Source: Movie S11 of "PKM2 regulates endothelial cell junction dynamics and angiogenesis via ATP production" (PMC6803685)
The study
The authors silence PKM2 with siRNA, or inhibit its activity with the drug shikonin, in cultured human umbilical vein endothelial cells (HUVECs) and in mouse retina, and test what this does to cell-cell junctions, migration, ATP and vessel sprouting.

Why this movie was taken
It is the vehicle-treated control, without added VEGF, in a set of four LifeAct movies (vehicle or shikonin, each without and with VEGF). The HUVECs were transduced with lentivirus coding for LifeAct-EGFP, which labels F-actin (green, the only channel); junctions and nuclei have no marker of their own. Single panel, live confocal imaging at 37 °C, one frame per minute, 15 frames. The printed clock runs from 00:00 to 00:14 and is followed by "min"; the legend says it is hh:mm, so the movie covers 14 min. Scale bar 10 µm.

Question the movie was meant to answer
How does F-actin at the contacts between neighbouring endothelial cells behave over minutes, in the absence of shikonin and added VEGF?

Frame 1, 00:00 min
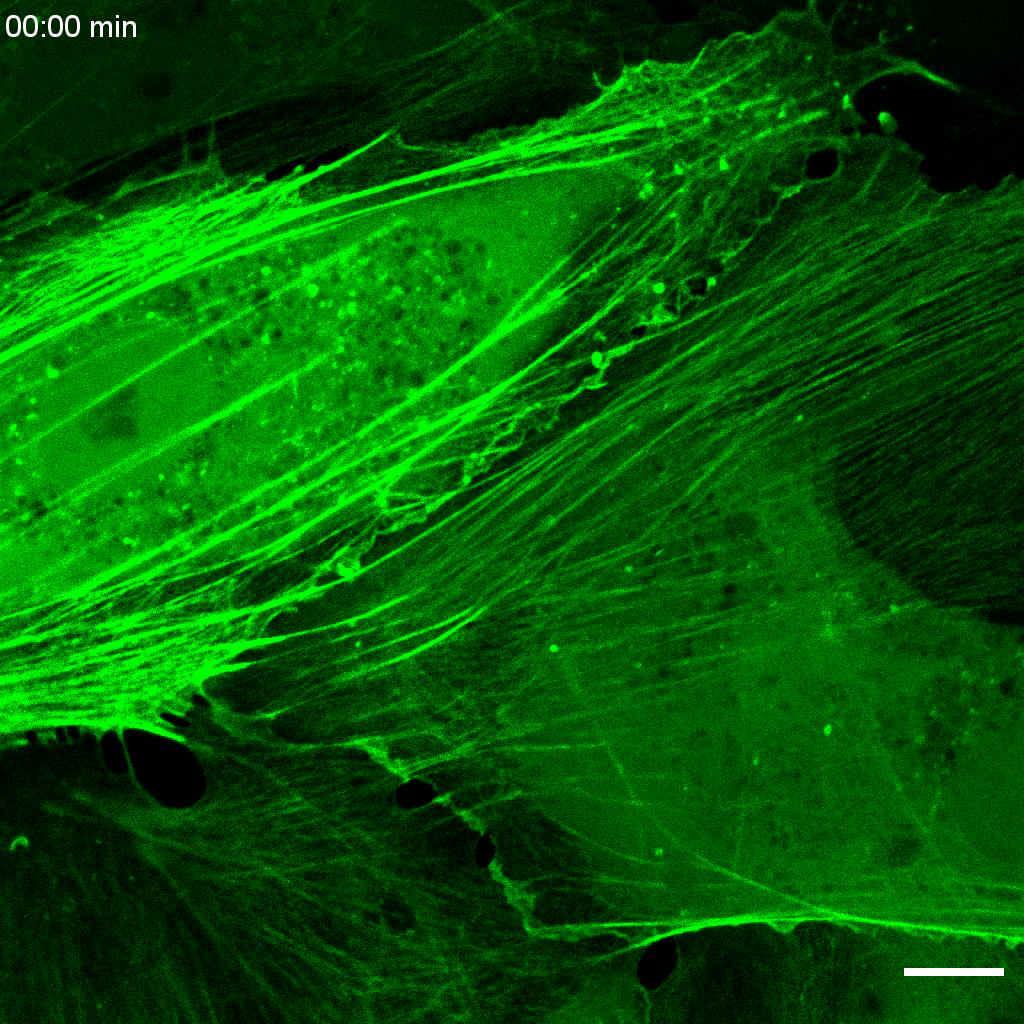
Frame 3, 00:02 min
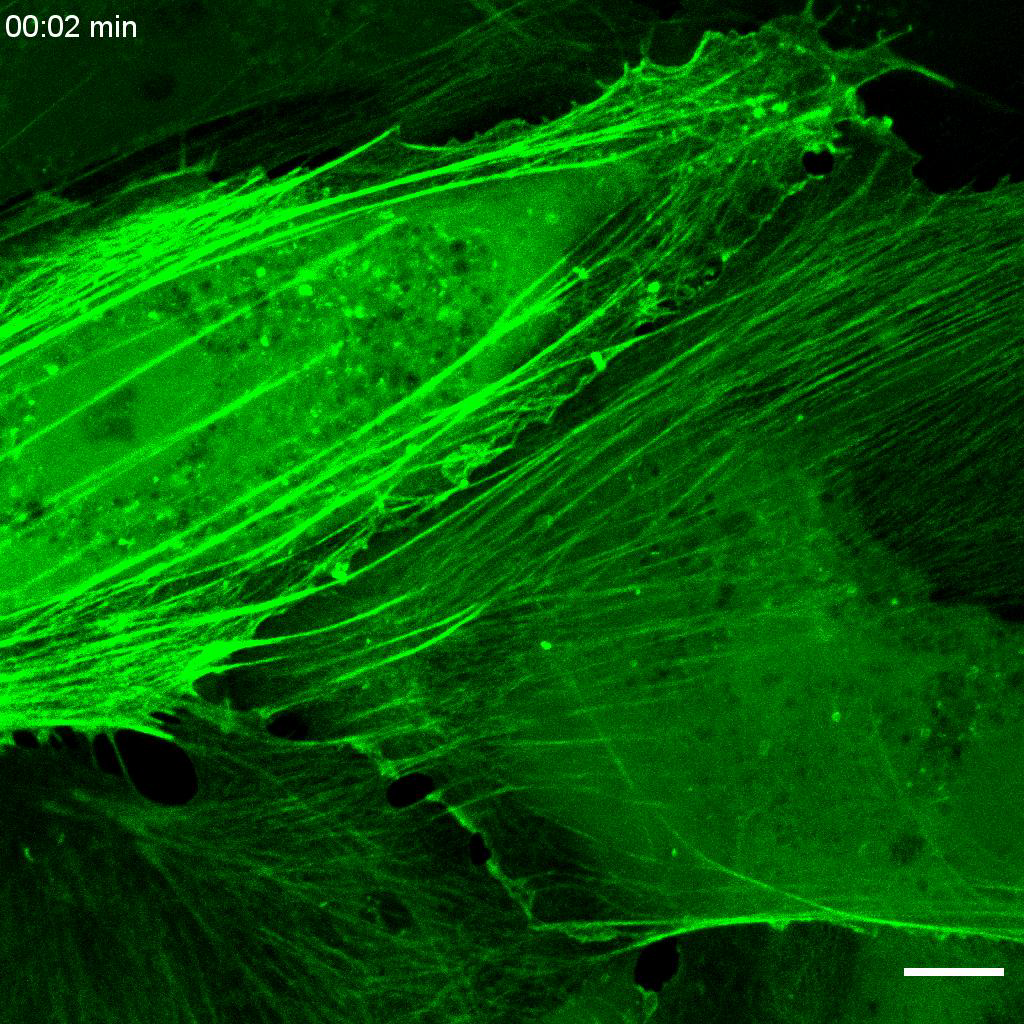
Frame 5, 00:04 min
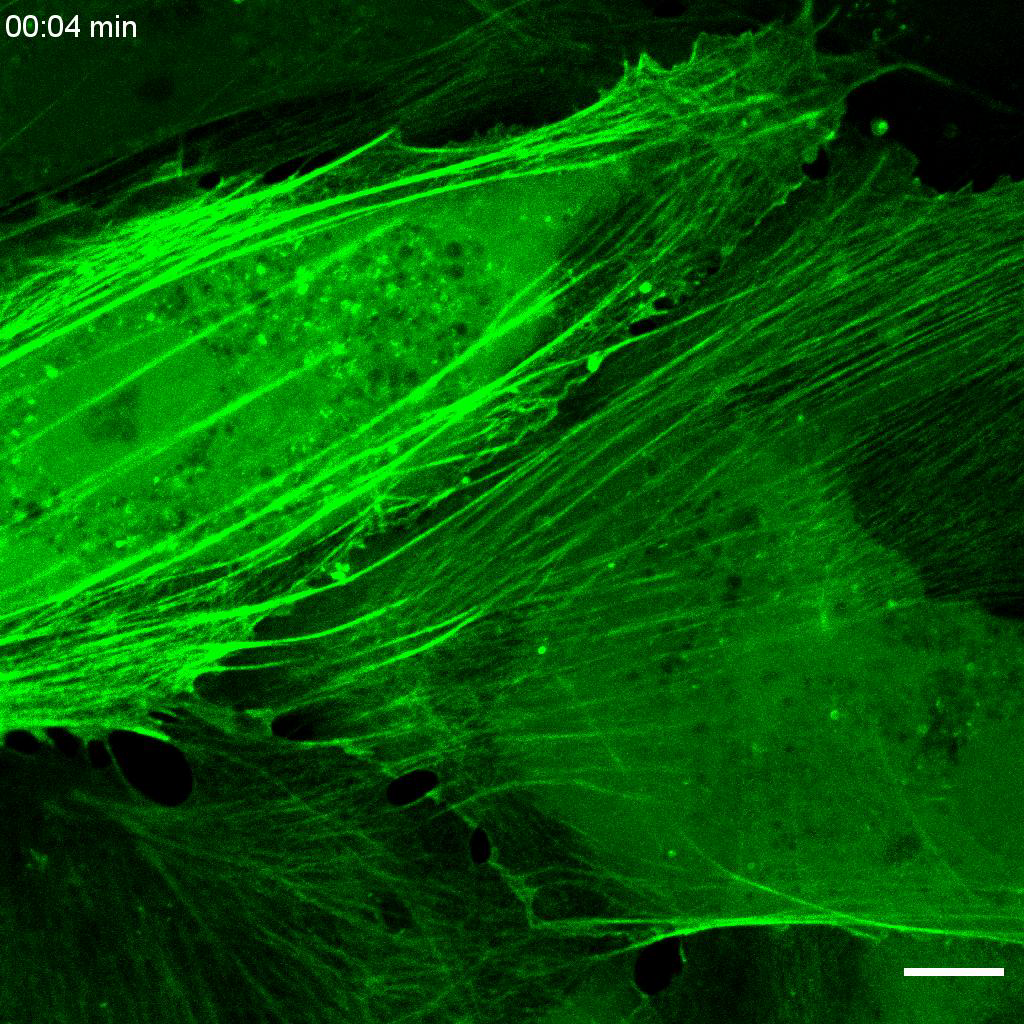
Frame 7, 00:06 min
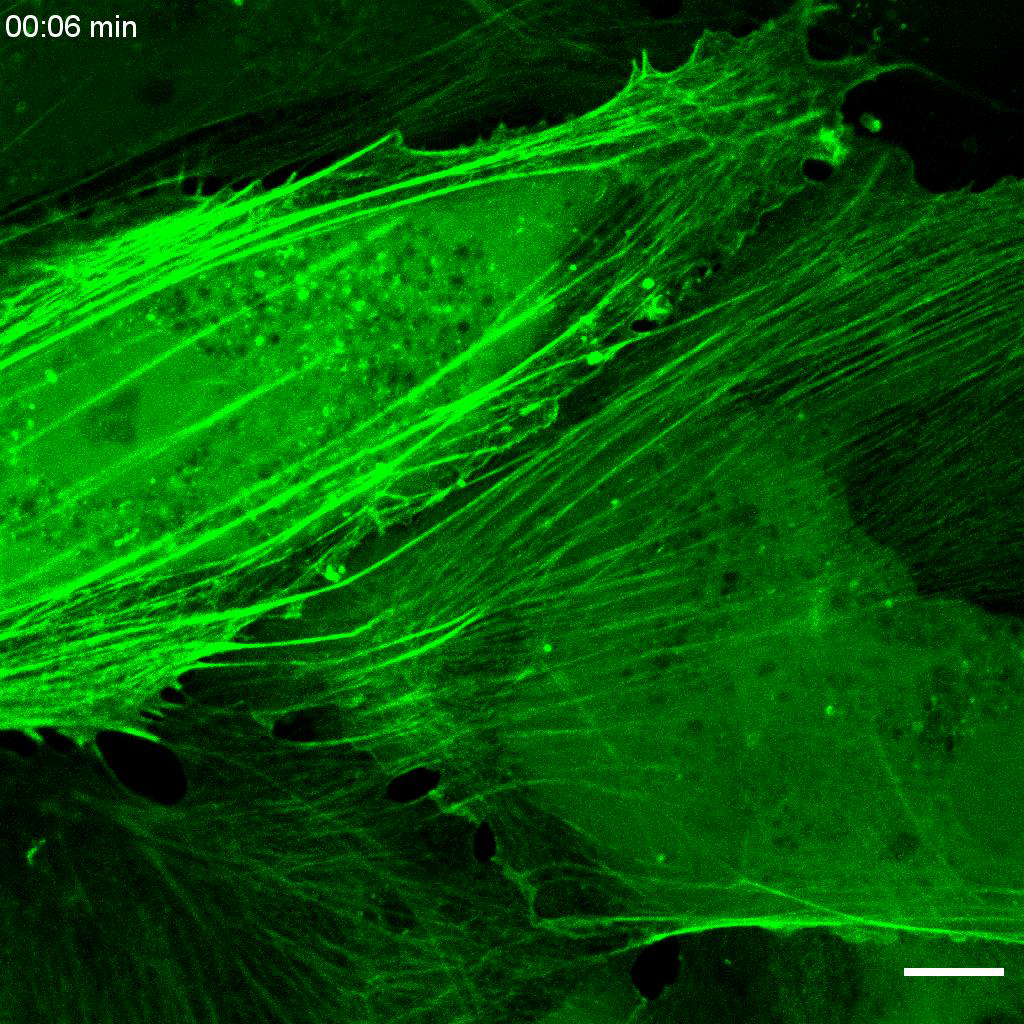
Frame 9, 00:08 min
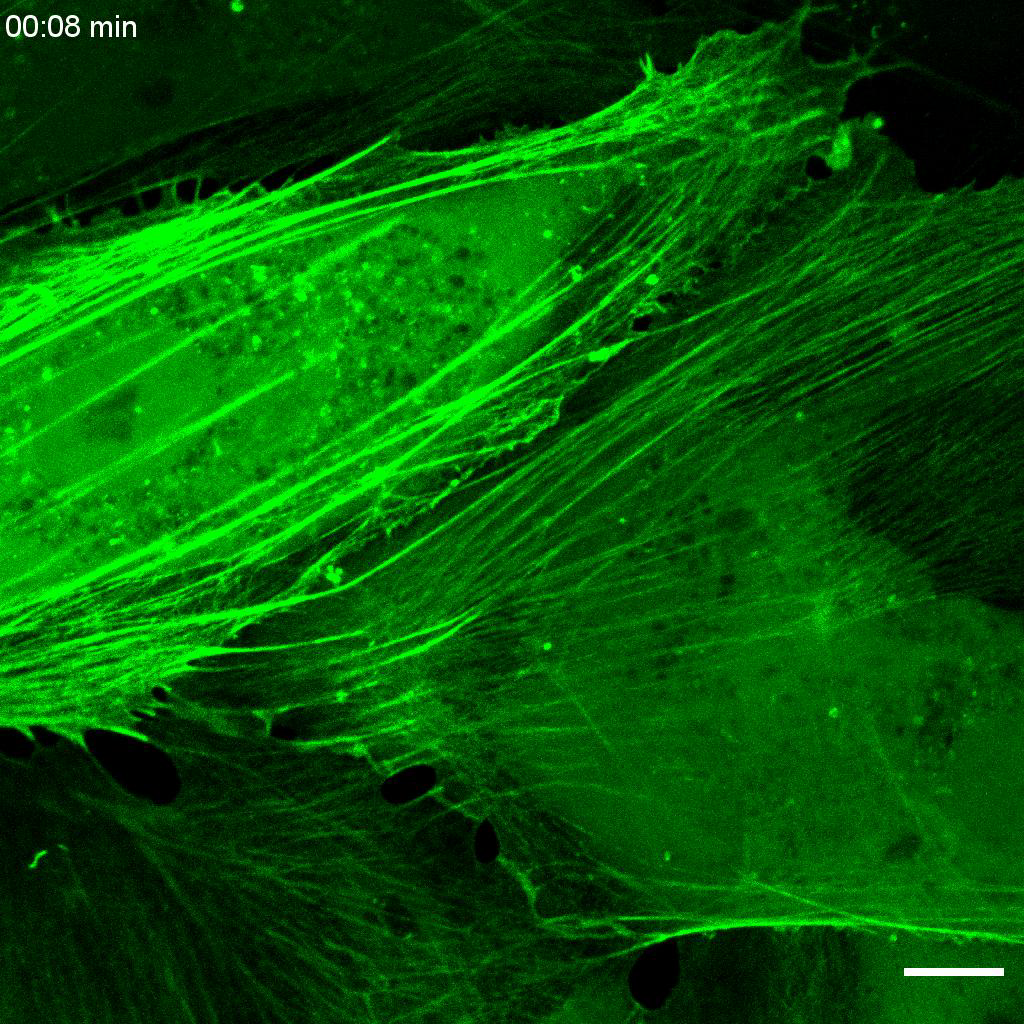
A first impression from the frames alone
A lobed actin rosette persists for 14 minutes on a margin where ruffles last one to two minutes. In every close-up frame the bright cell carries a compact, flower-like cluster of LifeAct-rich lobes, roughly 2-3 µm wide. Its lobes rearrange and sometimes show dark centres, and it drifts only about 1-2 µm toward the corner. The earlier notes did not separate it from the ruffles, and it is an exception to their claim that margin actin turns over in one to two minutes. It could be a podosome-like rosette, a site of repeated actin assembly around internalised membrane or junctional material, a folded membrane remnant anchored at a strong contact, or a midbody remnant. That it anchors the bend in the nearby bundle is a guess.

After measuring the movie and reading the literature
Long-lived actin knob between two vessel cells
At the edge of one cultured blood-vessel lining cell, one small lobed lump of actin stayed in view in all 15 frames (14 minutes) and was still there in the next movie of the same cell, while most bright episodes on that edge lasted one or two minutes; other lasting spots lie nearby, so it is not unique, and what it is remains untested.

What this lump is cannot be tested here: the movie has one channel and one focal plane, with no membrane, junction or podosome marker. What can be tested is whether it lasts.

It does. On the long lamellar margin of the bright HUVEC, one lobed LifeAct-rich cluster is present in 15 of 15 frames, 2.3-3.8 µm² in area. It moves 2.7 µm, more than first stated, in a nearly driftless field. Its base persists while knobs and attached ruffles change. Saturation makes its fall and recovery in brightness a poor measure of turnover. 

Most of the margin is briefer: 67 of 94 bright runs last one or two frames. But the cluster is not the only exception. A compact knob on the same margin and a round spot nearby also last the whole movie. A patch-correlation test did not cleanly separate the cluster from the rest of the margin. 

Movie S12, after VEGF, shows the same cell. The cluster is still there in frames 1-9, until a large JAIL covers or joins it. By Methods timing that is about 22 minutes observed in total, plus an unknown interval; the S12 legend's frame rate conflicts. This is a continuation, not a repeat: no lobed cluster was seen in the one other LifeAct field, S13/S14, where plain lasting spots occur.

The proposed anchoring of the bent bundle came out against. Cluster and bundle separate from 0.6 to 2.3 µm while the bend stays and sharpens. A link with gaps is weak: a gap adjoins the cluster clearly in 2 of 9 S12 frames and in 0 of 15 S11 frames.

I favour folded margin membrane or a residual contact point coated with F-actin (about 45%, inferred). Actin-coated vesicles or material taken from the neighbour are the main rival (25%); F-actin is known to accompany such uptake. Debris or a midbody remnant (15%) and recurring ruffles (10%) remain. A podosome rosette is unlikely, reported ones being 5-20 µm.

The source paper counts JAIL; neither Fig. 7 nor the text and supplement passages searched mention lasting foci. The nearest known result describes JAIL as 1-5 µm and in time frames of 5 min. What is left as new is the longer duration of one cluster in one cell: modest and probably ordinary. VE-cadherin and membrane co-imaging in z-stacks, with a count over many cells, would decide.

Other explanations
1. Actin-coated vesicles or junctional material taken from the neighbour: about 0.25. For: round lobes, dark centres in some frames; F-actin accompanies trans-endocytosed VE-cadherin (PMC3946293). Against: no movement into the cell interior in 24 frames; dark centres are inconsistent.
2. Attached debris, apoptotic fragment or midbody remnant: about 0.15. For: the plain round spots in S11 and S13 look inert. Against: this cluster changes shape and joins ruffles; autofluorescence is not excluded.
3. Separate ruffles recurring in one place: about 0.1. For: patch correlation overlaps with margin patches; ruffles join in frames 10-14. Against: present in 15/15 frames, lobes carried over between frames. Cycles under a minute are not excluded.
4. Podosome rosette: about 0.05. Reported rosettes are 5-20 µm of 0.5-1 µm dots (PMC5765046); this is 2-3 µm. No marker available.
5. Anchor of the bundle's bend: came out against, <0.05.
6. Imaging artefact: unlikely; no repeated frames (frame differences 14-16 grey levels), mean intensity falls about 8%, little drift.

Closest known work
Nearest, passages opened: PMC7815704, JAIL: 1-5 µm actin protrusions at endothelial contacts in time frames of 5 min. Same place and size; what is left as new is only duration (>14 min) in one cluster.
PMC5738342 (passages): LifeAct HUVECs, small lateral and large polar JAIL with VEGF; same probe and cells, no lasting cluster in passages read.
PMC7411154 (passages): a JAIL cycle over by 100 s; same ruffle turnover, no lasting focus in passages read.
PMC3946293 (passages): VE-cadherin structures taken into the neighbour with F-actin; uptake is not seen here.
PMC5765046 (passages): podosome rosettes 5-20 µm, median lifespan 204 min in Src-transformed fibroblasts; lifetime fits, size and setting do not.
PMC6119192 (listing only): oscillating junction-based lamellipodia in vivo.

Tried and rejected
Bundle anchoring: rejected. Uniqueness: rejected, 2 further lasting structures near the same margin. Patch correlation as proof of persistence: not discriminating. The dark triangle beside the cluster as a gap in S11: rejected, 34-42 grey levels against 0 in true gaps. Automatic spot counts: lower bounds only, since known cases are missed. Actin turnover from intensity: not measurable, saturated. Chance test for knots and gaps, FRAP, z-stack and co-markers: not run or not possible. Searches for lasting actin foci at endothelial contacts: none recognised in the listings. First detector script crashed, rewritten.

